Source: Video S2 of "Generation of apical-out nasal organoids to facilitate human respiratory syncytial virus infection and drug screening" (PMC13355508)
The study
The authors grow primary human nasal epithelial cells from healthy donors' biopsies as organoids with the apical side facing out, and test how culture temperature affects growth and differentiation. They also grow the cells as flat air-liquid interface (ALI) cultures on porous membrane inserts, with medium below and air above.

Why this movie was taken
It belongs to the ALI comparison of 32.5°C with the standard 37°C. It shows a living ALI culture from nasal donor 1 (37-year-old female), differentiated in PneumaCult-ALI medium at 32.5°C for 21 days. The image is a single grey panel that appears to be transmitted light, with no fluorescent marker or colour code evident. The frame interval and real duration are not stated. Scale bar 100 µm.

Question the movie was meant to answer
Is there any ciliary movement on the culture at this temperature and age, and if so where?

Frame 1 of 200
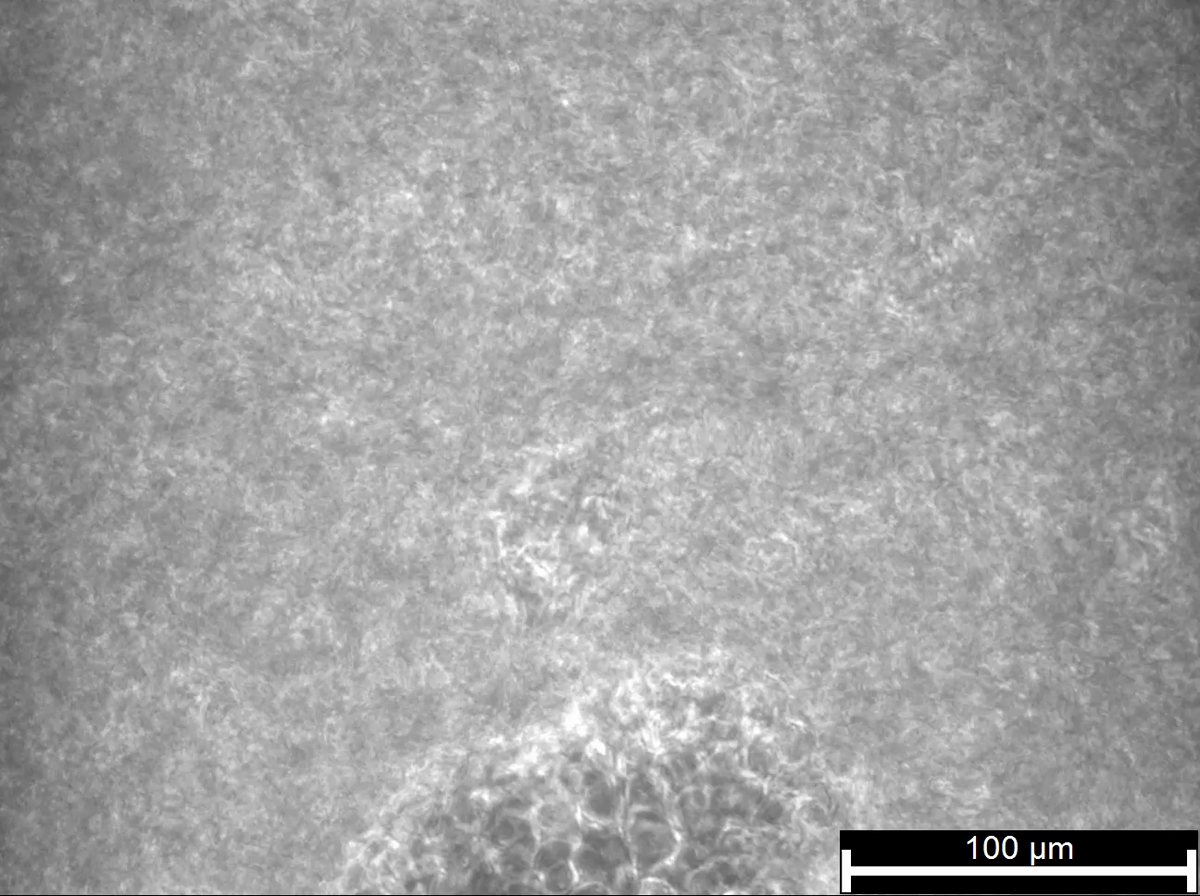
The nasal epithelium here is a pseudostratified sheet rebuilt from one donor's cells. In such cultures, basal stem cells sit on the porous membrane and renew secretory cells, which make mucus, and multiciliated cells, each carrying a couple of hundred motile cilia on its air-facing surface. Dynein motors burn ATP to slide the microtubules of each cilium and bend it, typically several to some fifteen times per second, and coordinated beating moves mucus along. Beating generally slows with cooling, but 32.5°C is close to the nasal lining's own temperature. The experiment asks whether 21 days of air exposure at that temperature yields beating cells, and where.

The epithelium appears to be a continuous layer with no open gap in view. Most of it shows only fine, fibrous texture without cell borders, as expected if focus lies near the apical surface, where cilia or microvilli and mucus would scatter light. At the lower edge, rounded and polygonal cell outlines roughly 10–15 µm across stand out in a dome-like patch, probably where the sheet bulges or thickens and focus cuts through cell bodies. Unlabelled contrast cannot identify cell types, and one still cannot show beating; rapid, local flicker in later frames would.

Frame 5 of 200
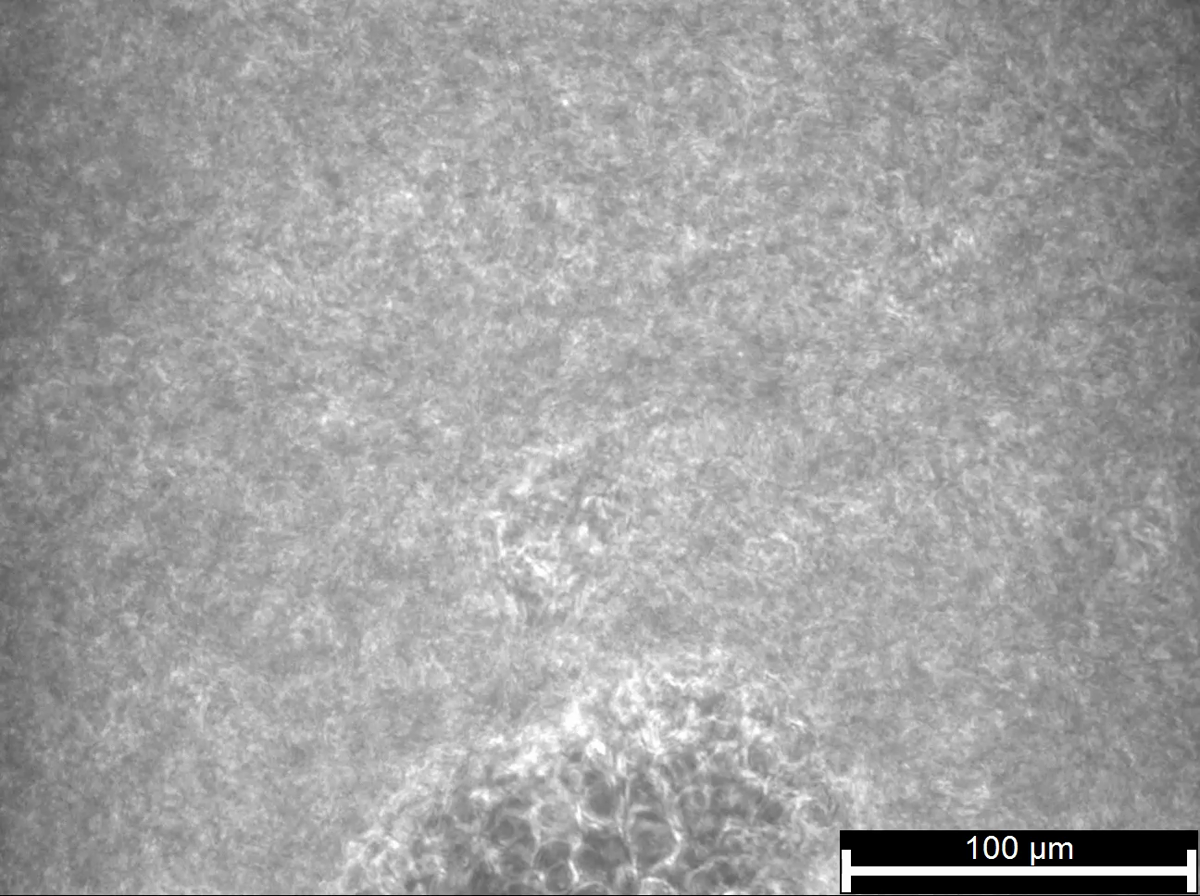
The epithelium completes no recognisable beat over these four frame steps. The cell outlines in the dome and the brighter rough patch in mid-field hold their places, so no cell shifts and no mucus or debris visibly travels across the surface.

One small area differs slightly from the quiet sheet: a ring-like feature about 15 µm across, beside the rough patch, where the fine texture changes a little more than elsewhere. Beating cilia would redraw texture in just such a cell-sized spot, but this is far too brief to call it a beat, because each exposure appears twice in the file and these steps hold only two new views. The frame interval is unknown, so the number of possible strokes cannot be worked out. Cells without mature cilia, idle cilia and cilia outside the focal plane all remain possible for the rest of the sheet.

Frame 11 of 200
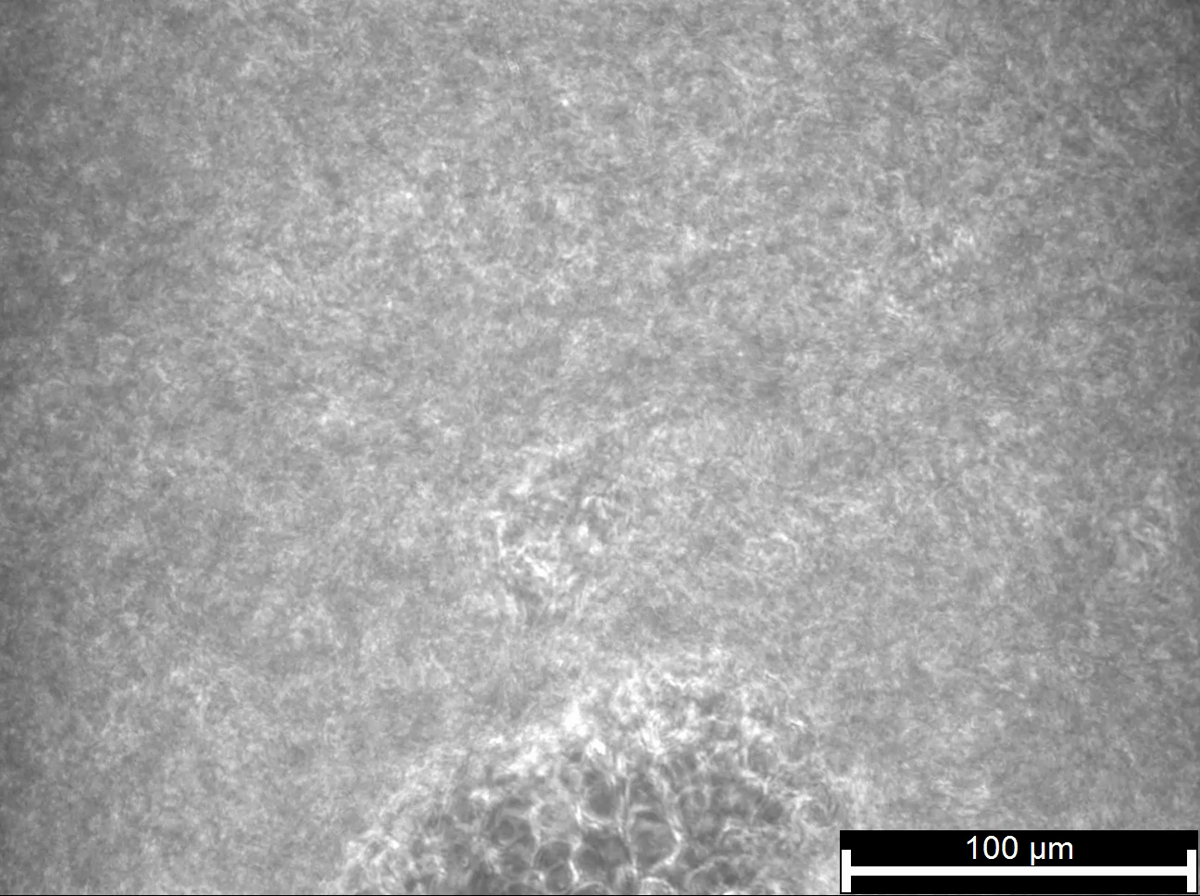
Cells at the ring-like feature may be starting to show ciliary activity. Over roughly 24 by 11 µm, an area one to three cells wide covering the ring and the tissue beside it, the fine texture has fluctuated since the start more than in any quiet stretch of the sheet. The changes are very small, and there has been no time for them to repeat, so a beat is a guess.

The rest of the epithelium looks still: dome cells and rough patch keep their outlines and no mucus is carried along. Beating by a lone multiciliated cell would be expected to stay confined like this, since tight junctions hold its neighbours in place and a single tuft moves little mucus. Sparse multiciliated cells, immobile cilia or a focal plane below the cilia could explain the quiet elsewhere.

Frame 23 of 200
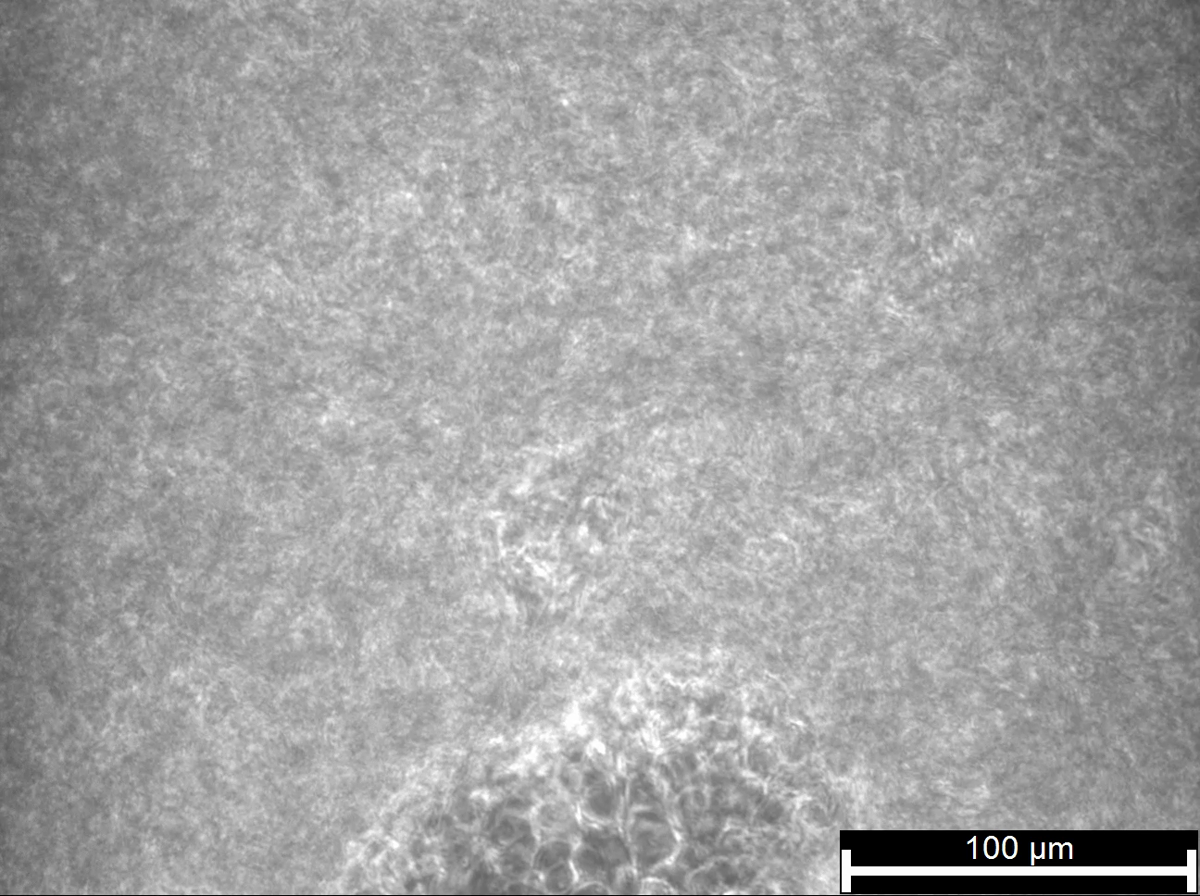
The ring-like feature goes through about one full swing in its fine texture during these twelve steps, cresting near frame 13 and returning toward its opposite extreme by about frame 20. A cilium that bends out and recovers would change the light it scatters in this way, while the border of its cell stays put. One swing is not yet a rhythm, so beating is probable rather than shown.

The rough patch behaves differently. Its outline stays, but contrast inside it has drifted slightly and has not come back, more than in the quiet sheet. A slow change in mucus, a shed cell or an uneven cell surface could do this, and it does not look like a beat. The dome cells and most of the sheet remain still, with no transport of mucus, so vigorous widespread beating is unlikely in this plane.

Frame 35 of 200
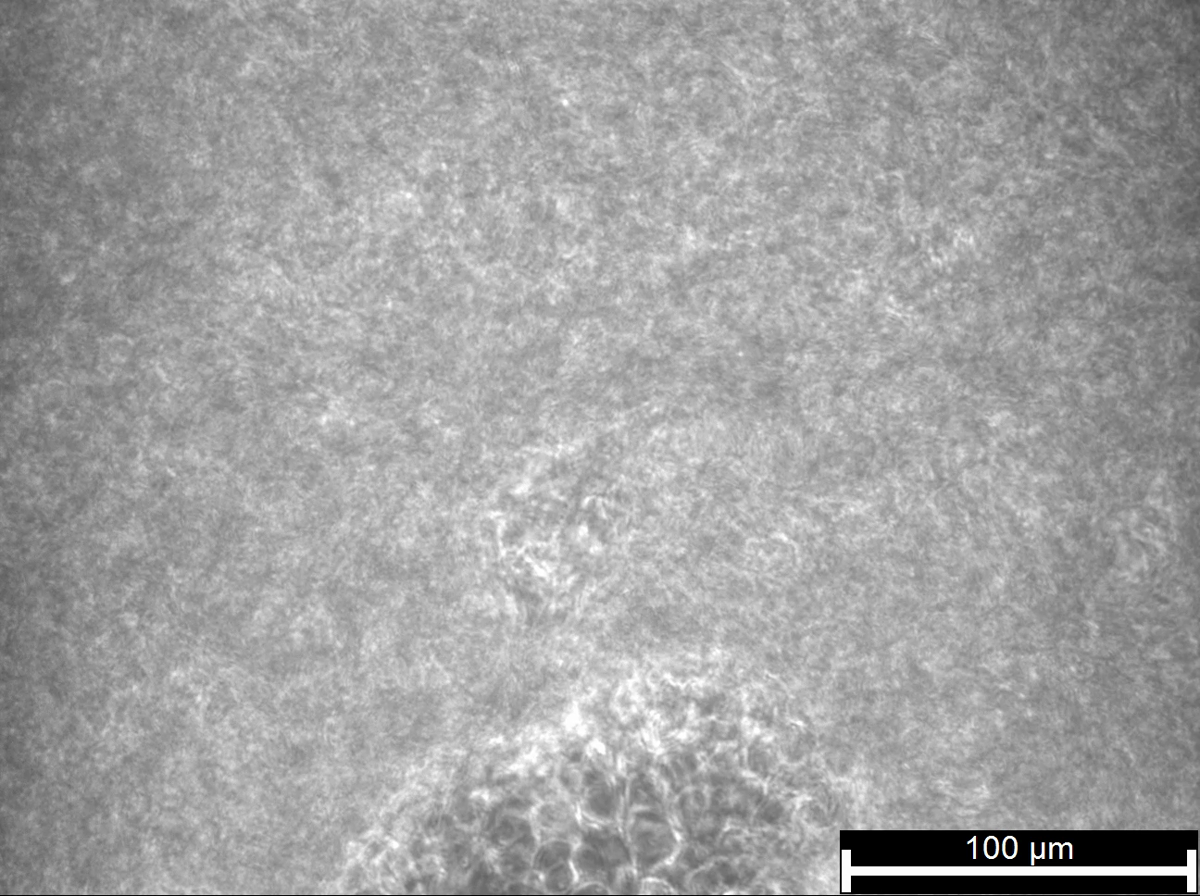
Cells at the ring-like feature now show a repeating movement, probably ciliary beating. Their texture crests again near frame 27, about 13 frame steps after the previous crest, while the ring's border stays fixed. A second small spot about 23 µm away, on the side toward the dome, swings with the same period. Two spots keeping time could be cilia of nearby multiciliated cells that are mechanically coupled, or mucus and membrane rocked by the same tuft.

The quiet sheet around them does not share this swing, which argues against lamp flicker or vibration of the whole culture. The dome cells keep their outlines, and no mucus is carried along. The rhythm cannot be turned into beats per second because the frame interval is unknown, and a faster beat could be undersampled.

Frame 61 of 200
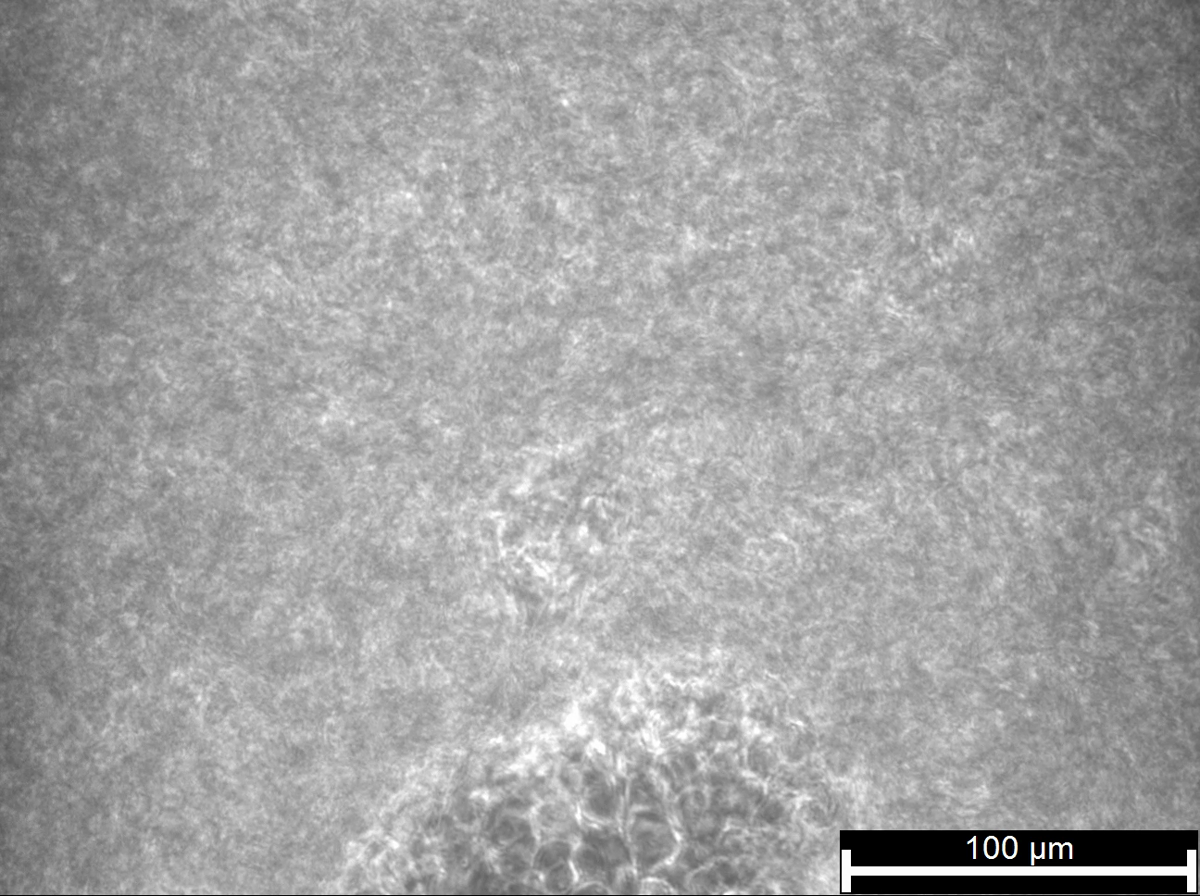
The ring cells keep beating, probably by cilia: their texture crests again near frames 39 and 51, holding the period of about 13 steps, and the spot beside them stays in time. Two weaker spots now repeat too, each at its own pace. One, about 50 µm from the ring and farther from the dome, has a period near 11 steps; the other, about 65 µm beyond the rough patch, near 9. Separate multiciliated cells set their own beat rates, so different periods side by side are better explained by several independent tufts than by any disturbance of the whole dish.

Most of the field still shows no such rhythm and no mucus travels. Scattered active cells in a quiet sheet fit patchy differentiation. In other nasal cultures in this medium, kept at 37°C, beating was seen at 21 to 28 days of air exposure (PMC5745630), so patchy activity at day 21 is plausible; that temperature limits it here is a guess.

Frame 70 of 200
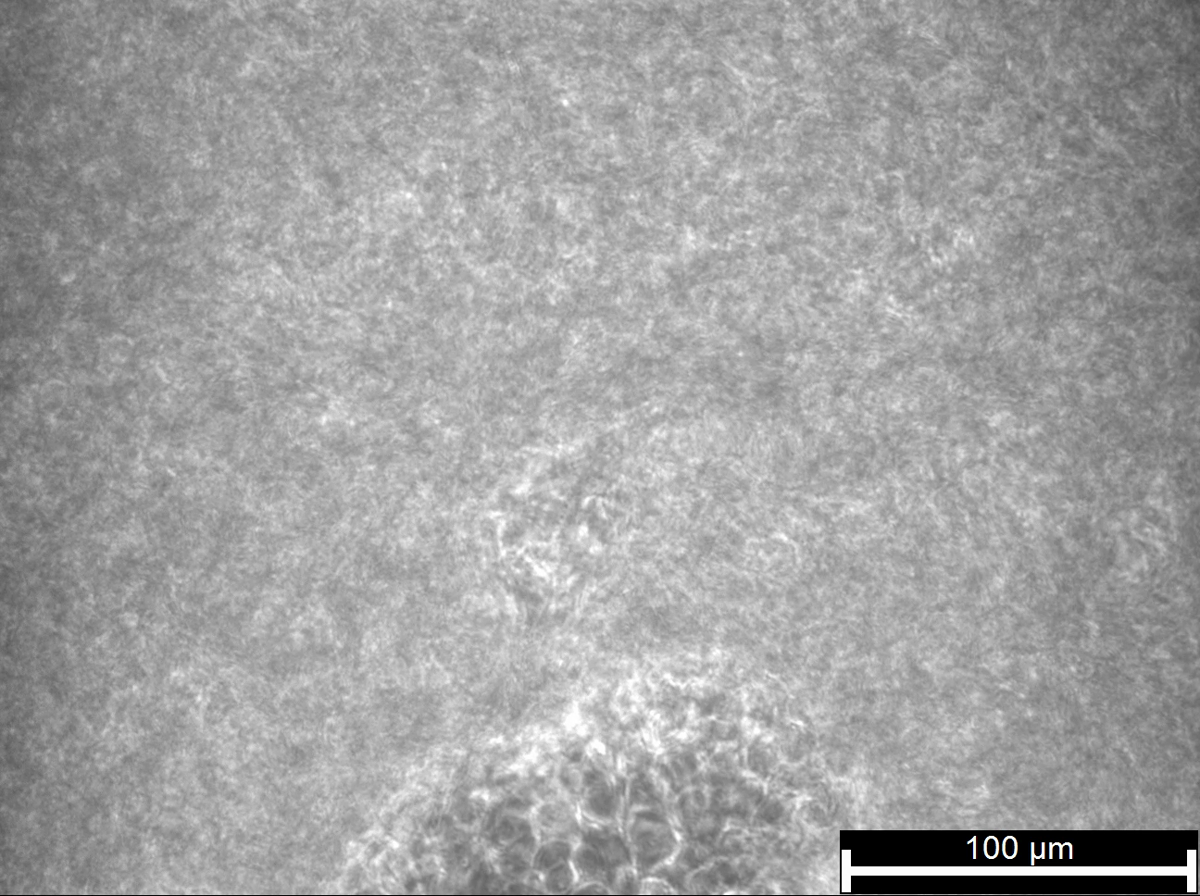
The ring cells go through most of one further swing in these nine steps, cresting near frame 63 and reaching the opposite extreme by about frame 70. The ring's texture changes more over this interval than any quiet stretch of the sheet, yet its border holds still, as expected if cilia move above a cell fixed by its junctions.

No mucus is carried along. This does not contradict beating: a few scattered or poorly aligned ciliated cells can beat without producing net flow, and thick mucus can stay put above them. The dome cells keep their outlines, and the bulk of the sheet remains quiet in this focal plane. A stain for ciliary tubulin would show whether those quiet cells lack cilia or carry cilia that are idle or out of focus.

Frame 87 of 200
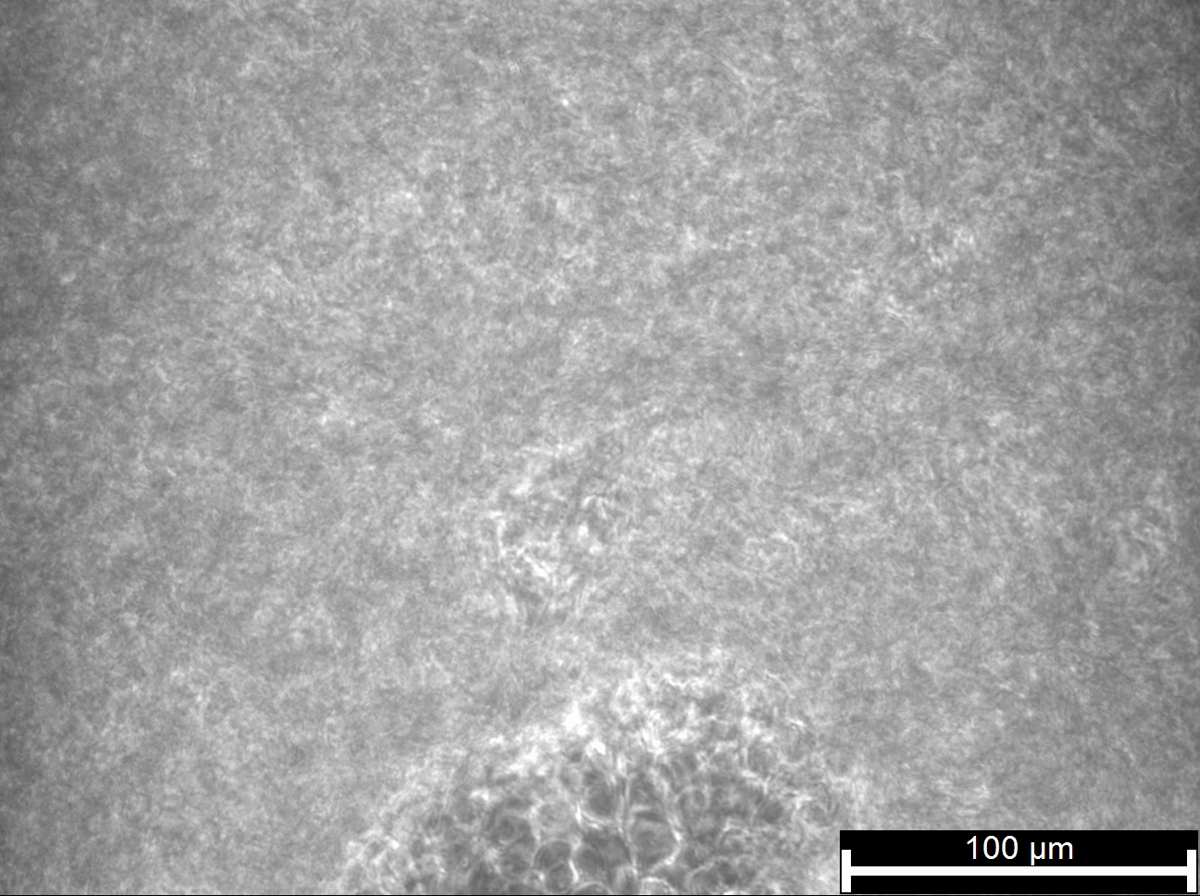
The ring cells complete a little more than one swing over these 17 steps: their texture crests near frame 75, reverses, and by frame 87 is close to the next crest. The period is still about 13 steps, and the neighbouring spot on the dome side crests with it. This steadiness favours motor-driven beating of cilia over noise on a contrasted edge, which would keep no period.

The active area is larger than the ring itself, reaching several micrometres into the tissue on the side toward the rough patch. One large tuft, or two or three adjoining multiciliated cells, could account for it. Activity confined to a few cells is common in other airway cultures because individual cells complete ciliogenesis at different times. The dome cells and the rest of the sheet remain still, and no mucus is carried along.

